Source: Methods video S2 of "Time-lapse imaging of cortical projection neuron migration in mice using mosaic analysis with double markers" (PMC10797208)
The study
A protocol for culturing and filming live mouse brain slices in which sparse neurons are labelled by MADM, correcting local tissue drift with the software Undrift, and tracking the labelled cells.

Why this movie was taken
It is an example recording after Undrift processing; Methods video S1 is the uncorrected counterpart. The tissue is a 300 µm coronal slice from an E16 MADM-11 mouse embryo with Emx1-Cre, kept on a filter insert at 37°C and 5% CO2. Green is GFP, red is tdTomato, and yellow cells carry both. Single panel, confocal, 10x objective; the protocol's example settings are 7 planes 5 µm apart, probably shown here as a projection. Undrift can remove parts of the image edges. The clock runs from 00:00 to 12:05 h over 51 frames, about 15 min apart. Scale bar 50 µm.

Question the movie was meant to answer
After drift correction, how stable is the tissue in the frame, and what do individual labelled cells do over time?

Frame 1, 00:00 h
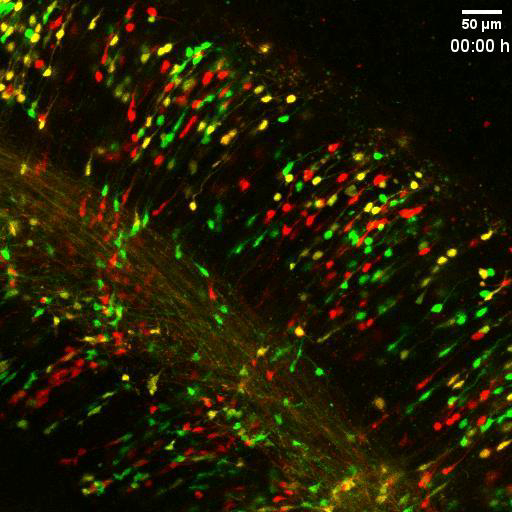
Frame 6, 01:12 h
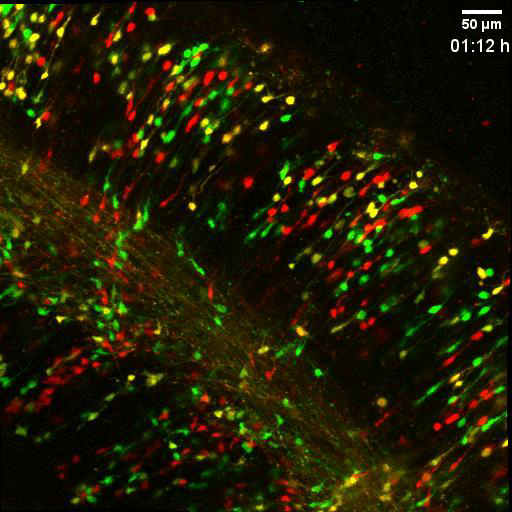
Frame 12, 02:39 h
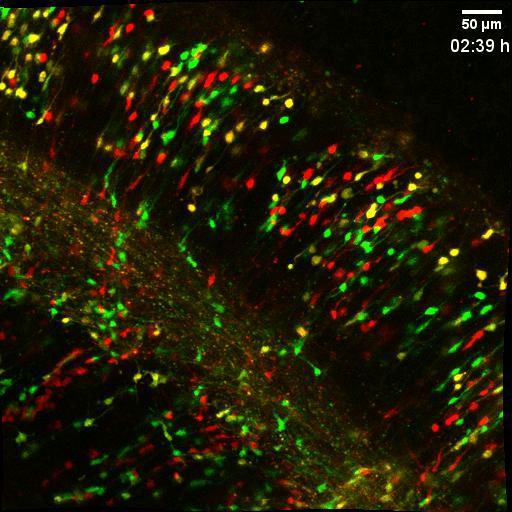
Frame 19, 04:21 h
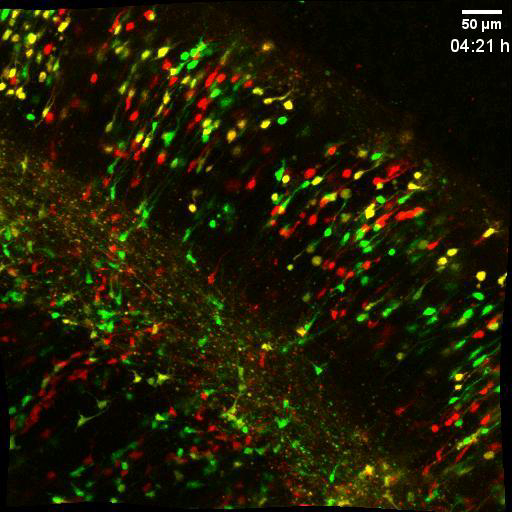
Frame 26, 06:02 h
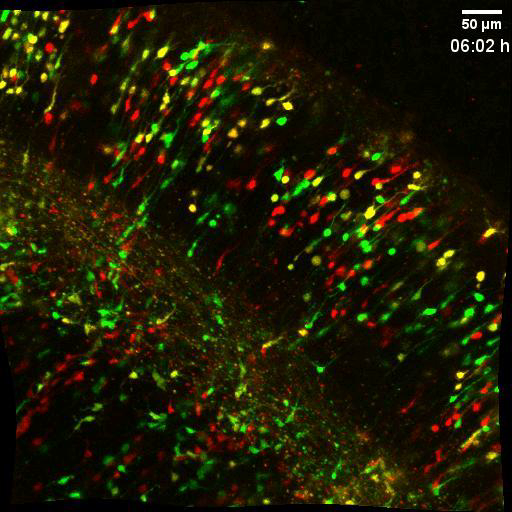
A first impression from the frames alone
A second neuron waits for hours at the fibre band's outer border as a star-shaped cell, then becomes bipolar and climbs. Seen: a dim double-labelled cell at the border looks angular or star-shaped through about 02:54 and advances little until roughly 06:00. It draws out into a radial spindle from about 04:50, then its soma climbs by an estimated 60-70 µm by 12:05, ending just below a group of rounded neurons. Inference: this is an independent case of the long border pause already described for one GFP neuron, at a separate place along the band and with a different label. Two cases make a shared holding step at this border more plausible than one idiosyncratic cell. The cause (glial contact, a cue, or maturation time) is not shown. Pauses in multipolar form are known from other work, mainly deeper in the intermediate zone and subventricular zone.

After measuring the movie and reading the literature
Neurons pause below the cortical plate, then climb
A red-and-green labelled young neuron in a mouse brain slice sat almost still for about six hours near the outer edge of a fibre band, turned from star-shaped to spindle-shaped and then climbed about 75-90 µm, a kind of pause that earlier work has already described at this place.

Neurons bound for the mouse cortex often pass through a star-shaped stage, become spindles near the subplate and climb along radial fibres. The question was whether a second neuron waits for hours at the outer border of the fibre band before climbing.

First, what failed. A holding step at the border itself is not supported. Static fraction in all tracks shows no excess there, and climbing cells show a broad slow zone from 45 µm inside the band to 15 µm outside it, with no peak at the edge. The tests of cause, with labelled glia or blocked reelin, cannot be run on this movie.

The cell itself is real. A double-labelled neuron at the left margin is followed without a gap through 51 frames and looks the same in the uncorrected recording. It advances 8 µm in 5.8 h, steps, halts again, and then climbs 68 µm in the last 3.6 h; 88 µm in all. It waits about 20 µm inside the band edge, not on it. It began pear-shaped, was star-shaped only at about 02:10-04:06 and was a spindle from about 04:21.

How common is this? After removing one double count, 5 of 7 cells that crossed the edge had waited at least 2 h: 3 within 15 µm of the edge, 2 deeper, none above. Two crossers had no such wait, and 20 of 29 unselected tracks in the zone never climbed while tracked. A red star-shaped cell in another E16 slice waits about 4 h, becomes a spindle and climbs, though its later identity is unsure. No clear case was seen by eye in the E14 slice.

Slice damage is a live rival. Axons in the band bead in the first 2.5 h as this cell loses its elongated outline, and 5 of 6 border tracks are faster in frames 31-40 than before. Yet other cells climb early, and the 35 zone tracks as a group do not change shape during beading, so a shared setback is unlikely. Ordinary stop-and-go movement also remains possible.

The source paper is a protocol; neither its two figures nor the passages read describe this. The literature does: wild-type multipolar neurons in slices pause just under the subplate and then shift to locomotion (PMC7103628), with matrix signals implicated in the shape change. The reader's remark that such pauses are known mainly deeper overlooks this. What is left is one more example. Calling the place subplate, the cell a projection neuron and the cause anything at all is inference.

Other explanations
1. Slice stress or recovery lengthens the wait (about 25%). For: fibres bead in the first 2.5 h (bead count 133 at frame 1, 255 at frame 11, then flat) as A loses its elongated shape; 5 of 6 border tracks are faster in frames 31-40 than in frames 1-30 (cell A may be counted twice). Against: climbers above the plate base move 10-11 µm/h in frames 1-20; the zone's cells as a group do not change shape with beading. Coincidence in time only; not tested by intervention.
2. Ordinary stop-and-go locomotion with one long stop (about 25%). For: A was elongated at first and stopped twice; long stops are common, 14 of 21 climbers, and some lie deeper or higher. Against: A and B lose their elongated outline before climbing.
3. Two different cells joined (under 3%). Against: unbroken in raw and corrected movies.
4. Drift-correction artefact (under 3%). Against: raw movie agrees; nearby beads stay almost level.
5. Interneuron or glial precursor (about 5%). Against: Emx1-Cre labels mainly the projection lineage (established knowledge), radial climb.
Rivals 1 and 2 can hold together with the main explanation, so these do not add to 100%.

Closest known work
Nearest: PMC7103628 (opened; review of subplate neurons): in cultured slices, wild-type migrating multipolar neurons pause just under the subplate and then shift to locomotion. Same: place, pause, shape change, climb. Differs: in utero electroporation, not MADM; subplate identified there, not here. Left as new: only another example with another label, in an unstained slice.
PMC11239934 (opened): multipolar-to-bipolar transition at the subplate with time-lapse imaging and ADAMTS2/TGF-beta.
PMC10957175 (opened): the transition in the subplate/intermediate zone needs a neurocan-tenascin-hyaluronan complex.
PMC4231986 (opened): review; a day or more multipolar, then bipolar locomotion.
PMC7596244 (opened): cites the static multipolar stage in mouse SVZ and saltatory locomotion with pauses.
Abstracts only: PMC4164783, PMC4844105, PMC6786859, PMC3670835.

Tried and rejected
Border-specific dwell in all tracks: no excess (includes beads and settled cells). Among climbers: broad slow zone, no peak. Group loss of shape during beading: negative. Signal of A's early upward process: too close to sham to use. First automatic track of B jumped to a bead after frame 31 and was re-seeded by hand. In my first version, cell A's two tracks were not recognised as one cell; counts are now corrected. Central and bottom-right areas were checked as alternative identities of the reader's cell; the left-margin cell fits the stated times best. Not runnable here: labelled glia, reelin block, subplate staining.

